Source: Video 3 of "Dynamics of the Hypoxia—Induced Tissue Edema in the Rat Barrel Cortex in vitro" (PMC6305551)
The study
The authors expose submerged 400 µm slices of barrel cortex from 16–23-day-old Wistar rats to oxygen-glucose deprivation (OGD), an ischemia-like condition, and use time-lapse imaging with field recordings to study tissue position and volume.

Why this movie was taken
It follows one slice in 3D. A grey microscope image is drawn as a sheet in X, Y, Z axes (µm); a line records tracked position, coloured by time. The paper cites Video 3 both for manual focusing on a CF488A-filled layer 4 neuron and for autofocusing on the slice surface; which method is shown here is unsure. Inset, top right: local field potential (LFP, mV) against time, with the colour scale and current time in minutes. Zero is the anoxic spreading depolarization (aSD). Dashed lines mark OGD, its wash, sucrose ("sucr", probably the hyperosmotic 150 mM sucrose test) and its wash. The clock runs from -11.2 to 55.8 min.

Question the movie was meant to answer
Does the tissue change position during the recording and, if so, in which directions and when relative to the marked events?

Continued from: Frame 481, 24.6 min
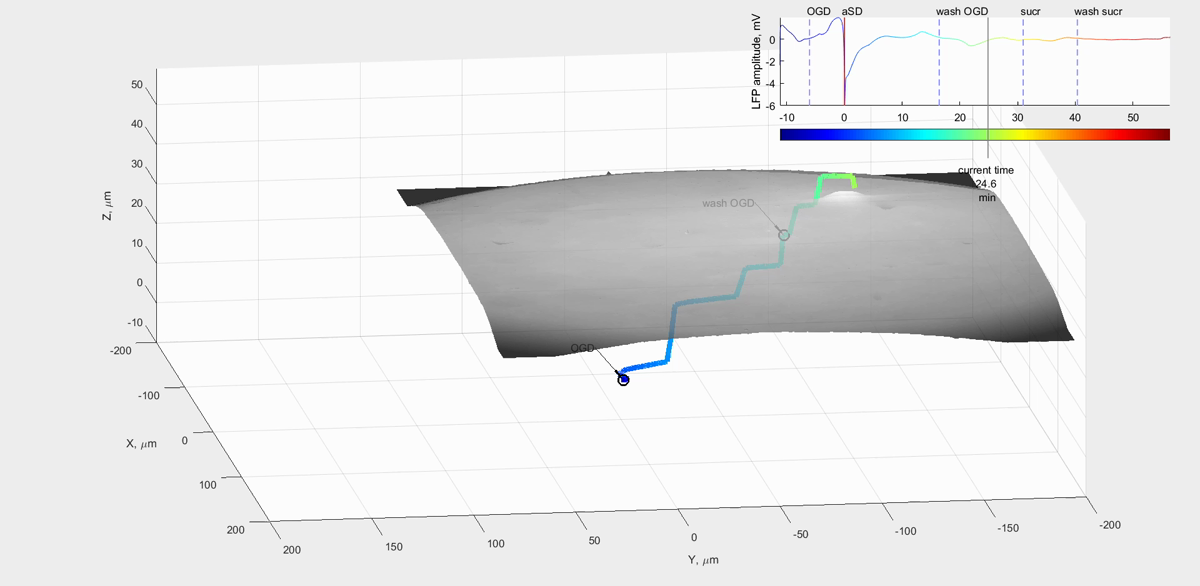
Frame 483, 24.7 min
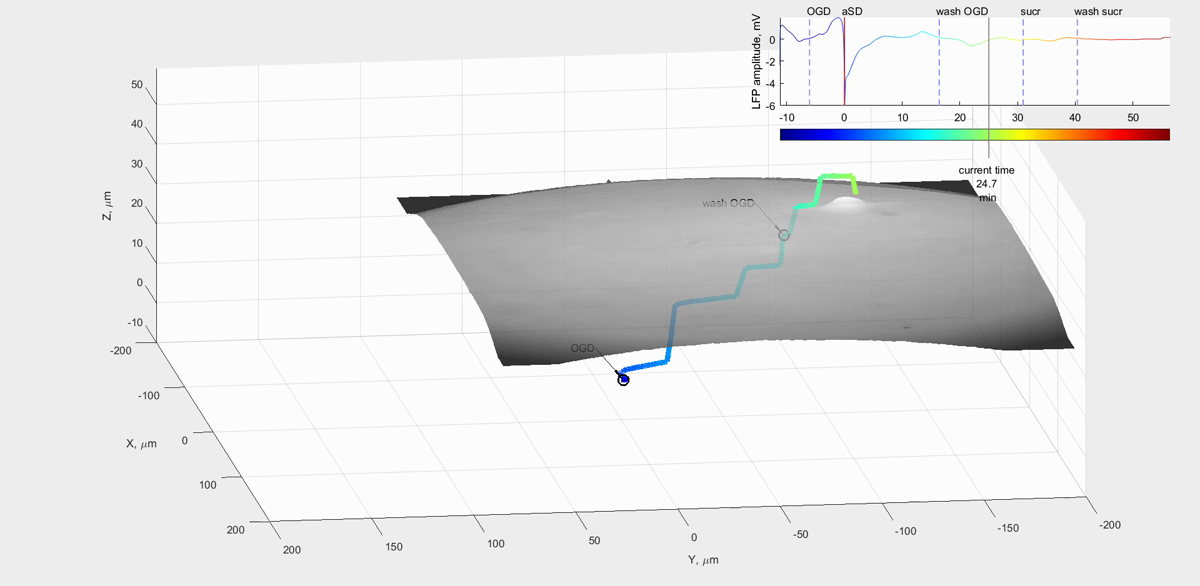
The slice does not shift sideways here, but its recorded height falls further, by about 2 µm in under ten seconds, making the dip since its plateau roughly 4-5 µm. The tracked site and the sheet's edges fall together, while the bright feature hardly moves along Y.

That is probably too fast to be the pace at which cells shed water, because restarted Na⁺/K⁺ pumps must first export the Na⁺ load before Cl⁻ and water can leave. The fine tissue structures also change: a crescent-shaped one fades and another small one sharpens, so the optical plane is probably moving through the slice. This favours the focus catching up with tissue that had sunk earlier, or correcting an overshoot, more than a sudden collapse.

A modest, slower loss of water during OGD wash therefore remains possible but unproven. Most of the roughly 42 µm rise persists, as expected if many cells still hold excess salt and water. The LFP stays near zero, with no new electrical event.

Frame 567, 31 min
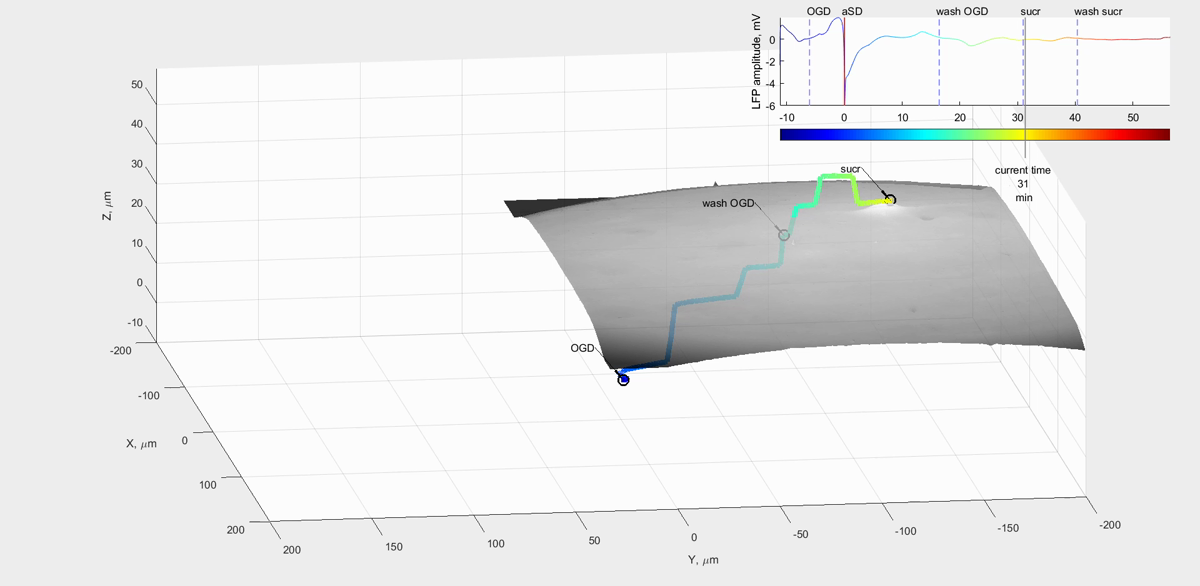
The slice is settling before the sucrose test: its sideways slide, which had already been easing during OGD wash, slows further. The height dip ends by about 25 min, roughly 7 µm below its peak, leaving about 35 µm of the rise. The site then holds level and slides about 15 µm toward negative Y by 31 min, easing from near 4 µm/min to perhaps 1-2 µm/min. The field's jump around 26-27 min is probably another recentring, since the track shows no matching jump.

Slowing without return suggests that net water gain is nearing balance, as leaks of Na⁺ and Cl⁻ are offset by recovering pumps, by emptied gradients, or by both. The flat LFP cannot tell these apart, and a partly detached slice might simply be coming to rest.

Sucrose is only just switched on, so nothing here can yet be attributed to it. Because it crosses membranes poorly, it should draw water out of cells, astrocytes first: in other slices they shrink within seconds in hyperosmotic fluid, while most neurons resist [PMC8536653]. As the slide was already slowing, later slowing alone would be weak evidence for an osmotic effect; a clear drop or reversal would be stronger.

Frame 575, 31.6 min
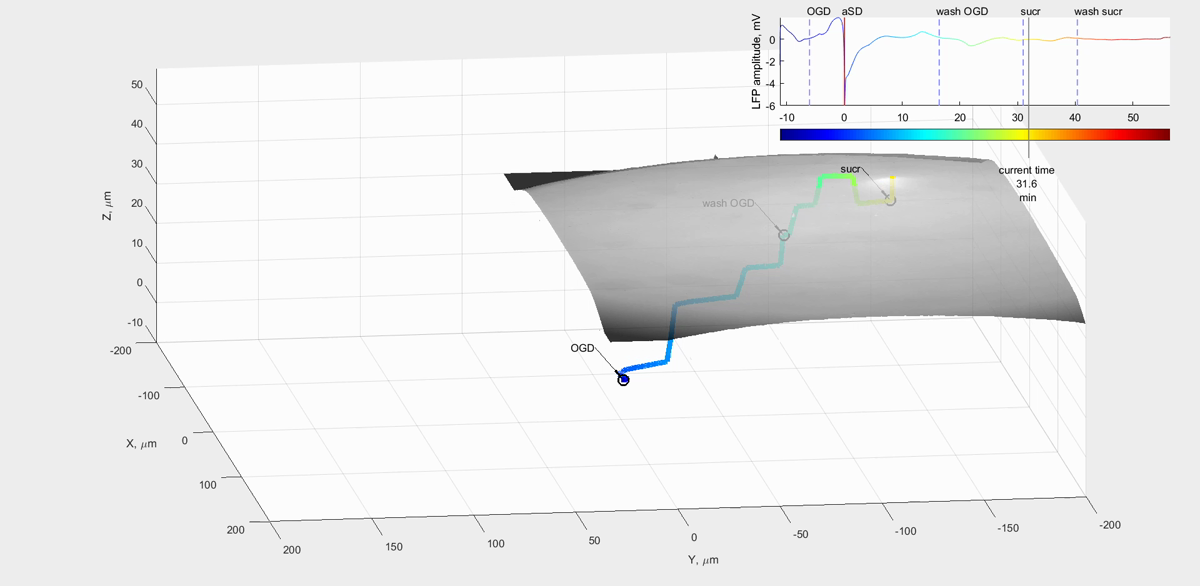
The slice does not sink as sucrose arrives; its recorded height rises, opposite to what water loss should produce. Within about 40 s of the switch the tracked site and the sheet climb together by roughly 6-7 µm, regaining the height lost in the earlier dip and bringing the total back near 42 µm, with almost no motion along Y.

Renewed swelling is an unlikely cause, since sucrose stays mostly outside cells and should pull water out through their membranes, and it may barely have reached the deeper tissue yet. Lagging focus correction could explain the rise, as before. Sucrose also raises the bath's refractive index, which could move the focal plane by several micrometres and mimic lifting. A real lift is possible too, if the denser solution buoys a loosely attached slice or uneven shrinkage curls it.

The sideways halt is compatible with dehydration, but the slide was already slowing. The LFP stays flat, so no new electrical event accompanies the change.

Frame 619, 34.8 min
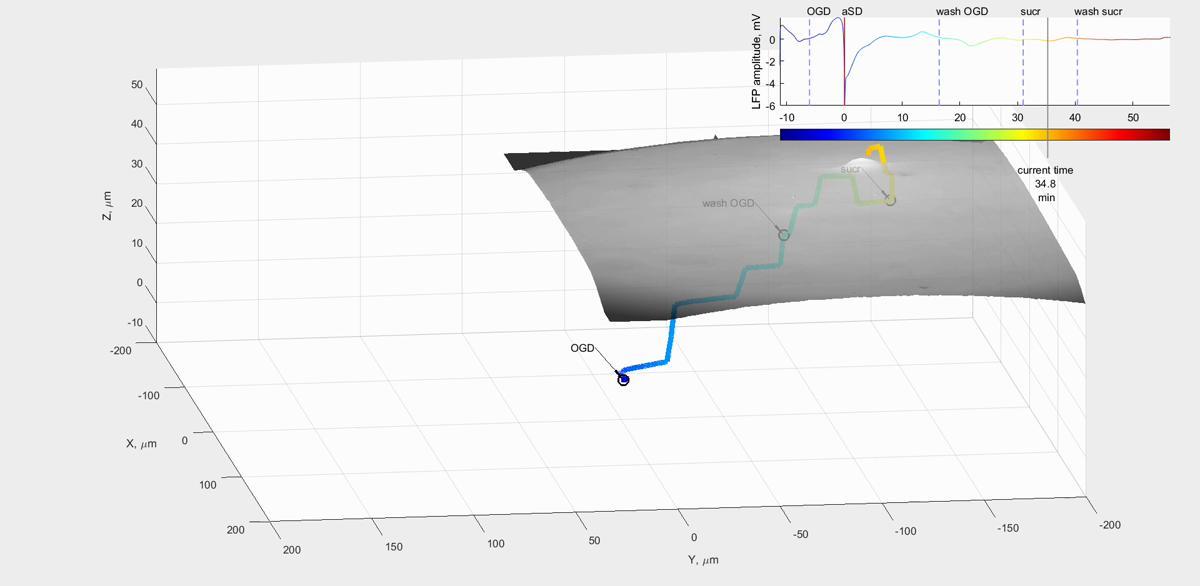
The slice now reverses its sideways slide, the clearest sign so far that sucrose is drawing water from swollen tissue. From a little after 32 min, within a minute or two of the switch, the tracked site and the bright feature, probably the filled neuron, move back toward positive Y. They cover about 10-13 µm by 34.8 min, near 4-5 µm/min. Gradual slowing alone would not turn the motion around. Sucrose stays largely outside cells, so water probably leaves for the hyperosmotic fluid, and the contracting tissue pulls this site back. Astrocytes are the likelier source: in other slices they shrink within seconds, whereas swollen neurons did not shrink after OGD even over 10-15 min in milder hyperosmotic fluid [PMC8536653]. Loosening or buoyancy could contribute.

Height behaves differently. The site rises about 7 µm more, mostly between 32.6 and 33.8 min, reaching nearly 50 µm, then dips about 2 µm. Sucrose's higher refractive index would deepen focus, so refocusing on the tissue would register as a rise; this probably masks or outweighs thinning. The late dip could be thinning or refocusing. The LFP stays flat, fitting an osmotic rather than electrical cause.

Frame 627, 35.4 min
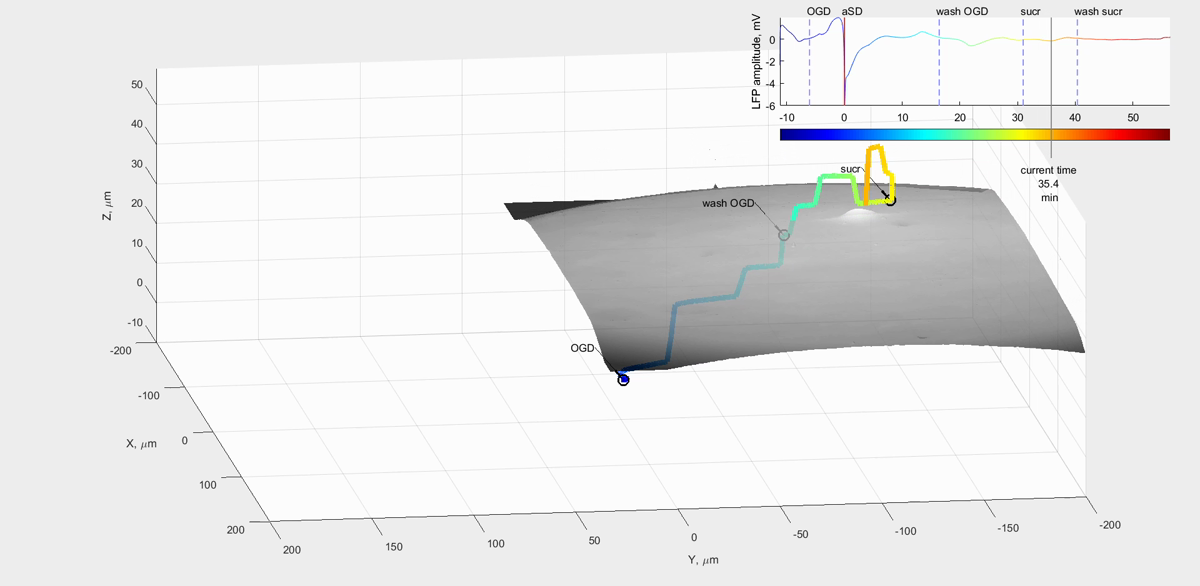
The slice now drops clearly in recorded height while sucrose is still flowing, but this brings it only back to where sucrose found it. From 34.8 to 35.4 min the tracked site and the sheet sink together by about 12 µm in an even descent, returning to roughly 35 µm. The dip of about 2 µm in the last note was probably the start of this fall.

Sucrose's higher refractive index should push recorded height up, so it does not readily explain a fall now. If that optical rise still applies, an unchanged reading would mean that the tissue beneath has thinned, as expected if water is leaving swollen cells, probably astrocytes more than neurons. But the net change since the switch is close to zero, and the fall lasts about 0.7 min, like the earlier height steps. It may simply be a focus correction undoing part or all of the earlier rise. Thinning is therefore possible but not shown by height alone; uncurling or settling could also contribute.

The site barely moves along Y, so the sideways return has paused. The LFP stays near zero, giving no sign of an electrical trigger or of recovered cell function.

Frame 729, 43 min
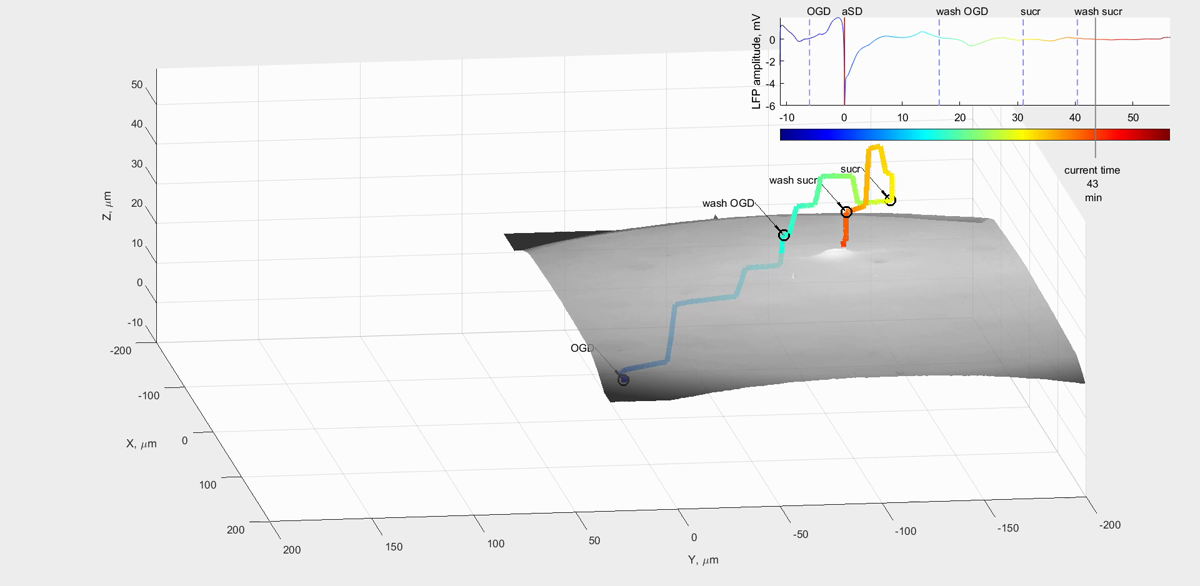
The slice keeps returning sideways in sucrose, then stops as sucrose wash begins at about 40.4 min. From 35.4 min the tracked site and the bright feature, probably the filled neuron, resume their return toward positive Y, covering about 10-12 µm at 2-2.5 µm/min. They also move about 10 µm back toward positive X, so the site now retraces both directions of its earlier slide. Counting both, the pace falls less than Y alone suggests. Height is essentially level. Water is probably still leaving cells, astrocytes more readily than neurons, and may slow as the osmotic gradient across their membranes shrinks.

After wash starts, Y motion nearly halts, as expected if the osmotic pull is fading, but the site and sheet drop about 7 µm by 41.5 min and perhaps another micrometre or two by 43 min. Returning water should swell cells, so this fall is opposite to a rebound. Sucrose leaving the bath lowers its refractive index, which would lower recorded height; lost buoyancy or late refocusing onto thinned tissue could also contribute. Roughly 27 µm of elevation remains, and the flat LFP shows no electrical recovery.

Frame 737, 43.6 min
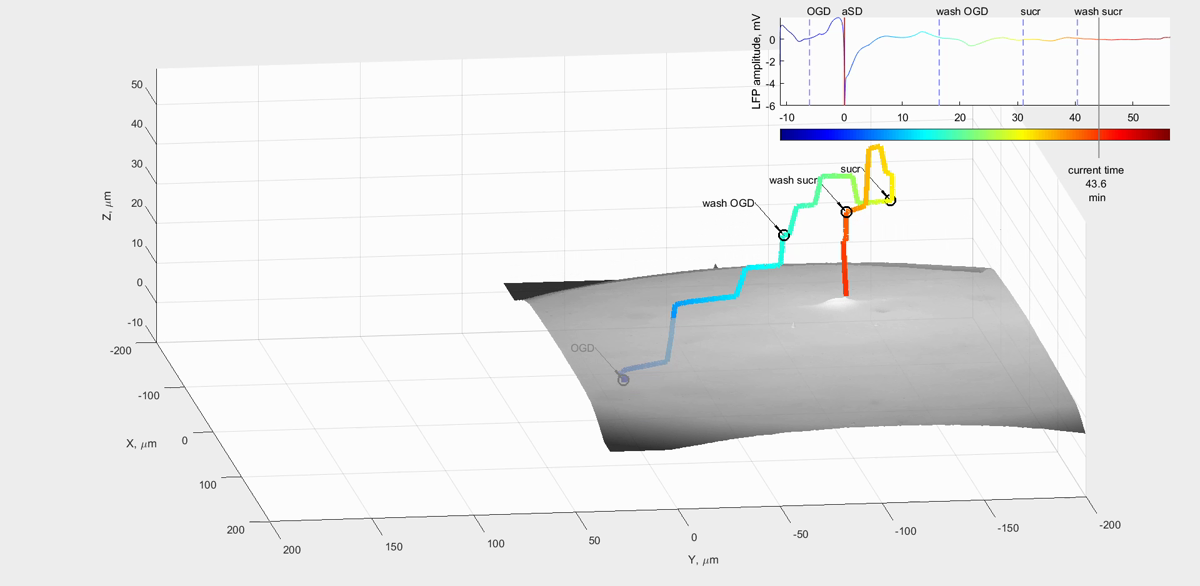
The slice's recorded height falls steeply about three minutes into sucrose wash, opposite to the swelling expected when water returns to dehydrated cells. The tracked site and sheet sink together by about 12 µm in roughly 40 seconds, evenly, with almost no motion along Y. Only about 15 µm of the original elevation remains.

At about 20 µm/min, the drop is probably too fast for cellular water loss and again suggests refocusing. As sucrose leaves the bath, its refractive index falls and focus shallows, so stationary tissue would register lower; lost buoyancy could add real settling. But the fall since wash began, about 20 µm, now exceeds the roughly 13-14 µm rise after sucrose onset, so my "mirror" reading in the last note is too simple. Late focusing on tissue thinned earlier by sucrose, or uncurling, may supply the rest.

The flat LFP offers no electrical cause. Cells may already be regaining water beneath this larger drop, but nothing here shows it.

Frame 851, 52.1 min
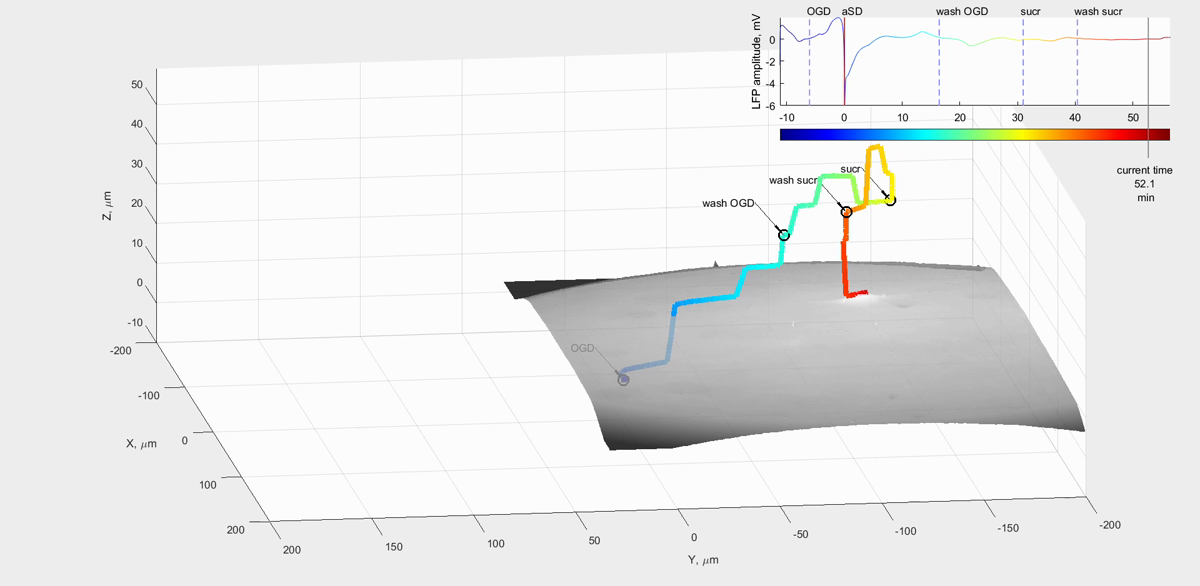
The slice now slides back toward negative Y, the direction it took during OGD, as expected if water is returning to its cells while sucrose washes out. From 43.6 to 52.1 min the tracked site and the bright feature, probably the filled neuron, move roughly 10 µm this way, with a smaller shift toward negative X. The pace starts near 2-3 µm/min and slows to around 1 µm/min or less.

Reversing with sucrose, then again with its wash, strengthens an osmotic cause over simple creep. Astrocytes probably take up most of this water, since in other slices they follow osmotic changes quickly while most neurons do not [PMC8536653]. The slide regains under half of the 25 µm or so lost in sucrose, and its slowing suggests water flux nearing balance, or a slice coming to rest.

Height stays essentially level, so this movie shows no matching vertical rebound. The bright feature becomes fainter, perhaps drifting out of focus, so some vertical movement may go unrecorded. The flat LFP again shows no electrical recovery.

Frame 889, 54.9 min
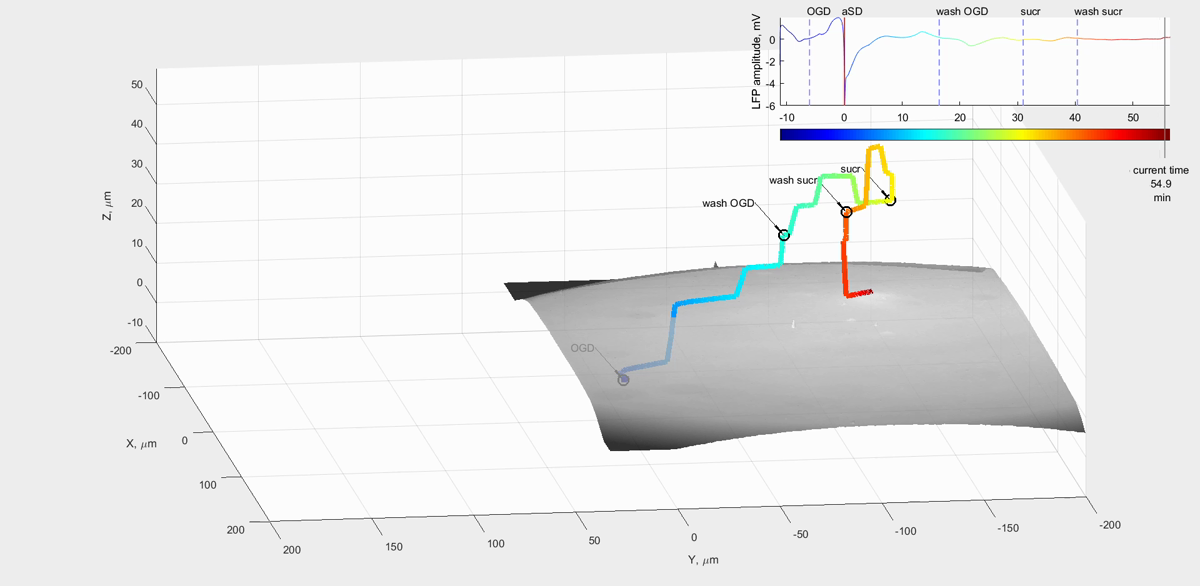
The slice is now nearly at rest, so water exchange with the bath has probably come close to balance about 14 min into sucrose wash. The tracked site creeps only about 2 µm further toward negative Y over nearly three minutes, under 1 µm/min, continuing the earlier slowing. Recorded height stays level, so there is still no vertical rebound.

With the osmotic pull gone, cells that lost water, probably astrocytes above all, have likely regained much of what they can hold, but the sideways return is only about half of what sucrose took away. Some lasting volume loss, or friction against the chamber floor, could explain the shortfall.

The site remains roughly 130 µm from its starting place along Y, about 50 µm along X and about 15 µm above its starting height, almost 40 min after OGD wash began. Persistent edema is the likely reason, since injured cells may keep their salt load, but a slice that slipped could also stay displaced. The nearly flat LFP does not show electrical recovery.

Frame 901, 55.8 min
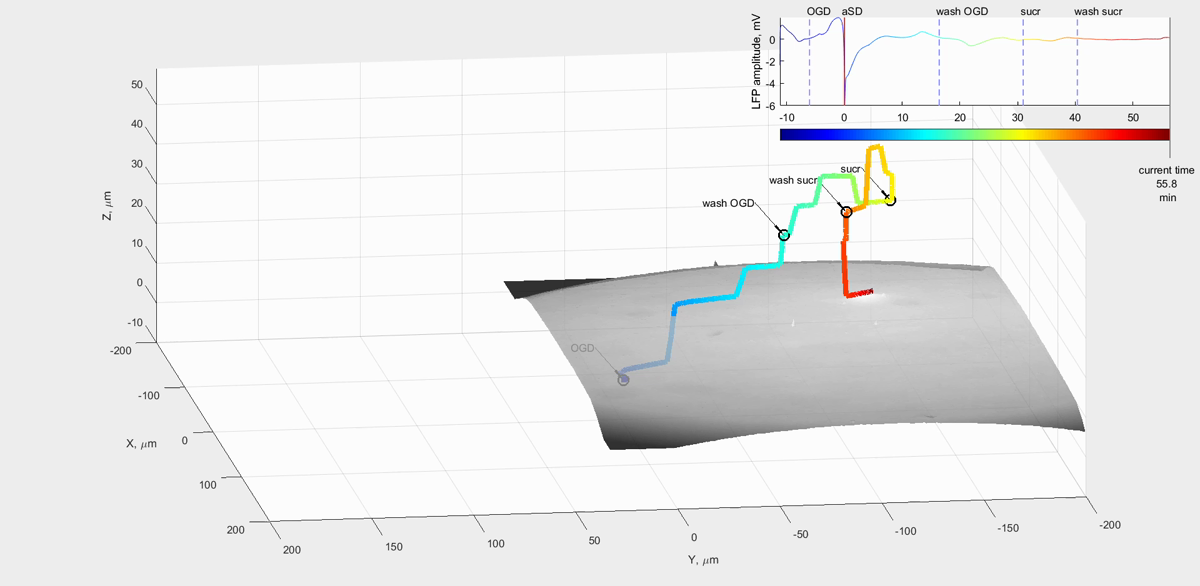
The slice does not visibly move in the last 0.9 min: the tracked site and the bright feature beside it stay put in Y and Z, and the LFP stays near zero. This fits net water flux near balance, though under a minute cannot exclude slow creep or later recovery.

The site ends about 130 µm toward negative Y and 50 µm toward negative X from its start, and about 15 µm higher. Tissue position therefore does change, mainly sideways, beginning along X with anoxic spreading depolarization, joined by Y about a minute later, and continuing past OGD wash. The lasting offset probably reflects salt and water that injured cells never expelled, with slipping as a further contributor. The strongest evidence for osmotic water movement is the reversal in sucrose and the partial return during its wash; the stretching of tissue during OGD supports expansion. Height is less reliable, because it moves in focus-like steps. Position alone cannot measure how much edema remains, nor does the flat LFP show cell recovery.

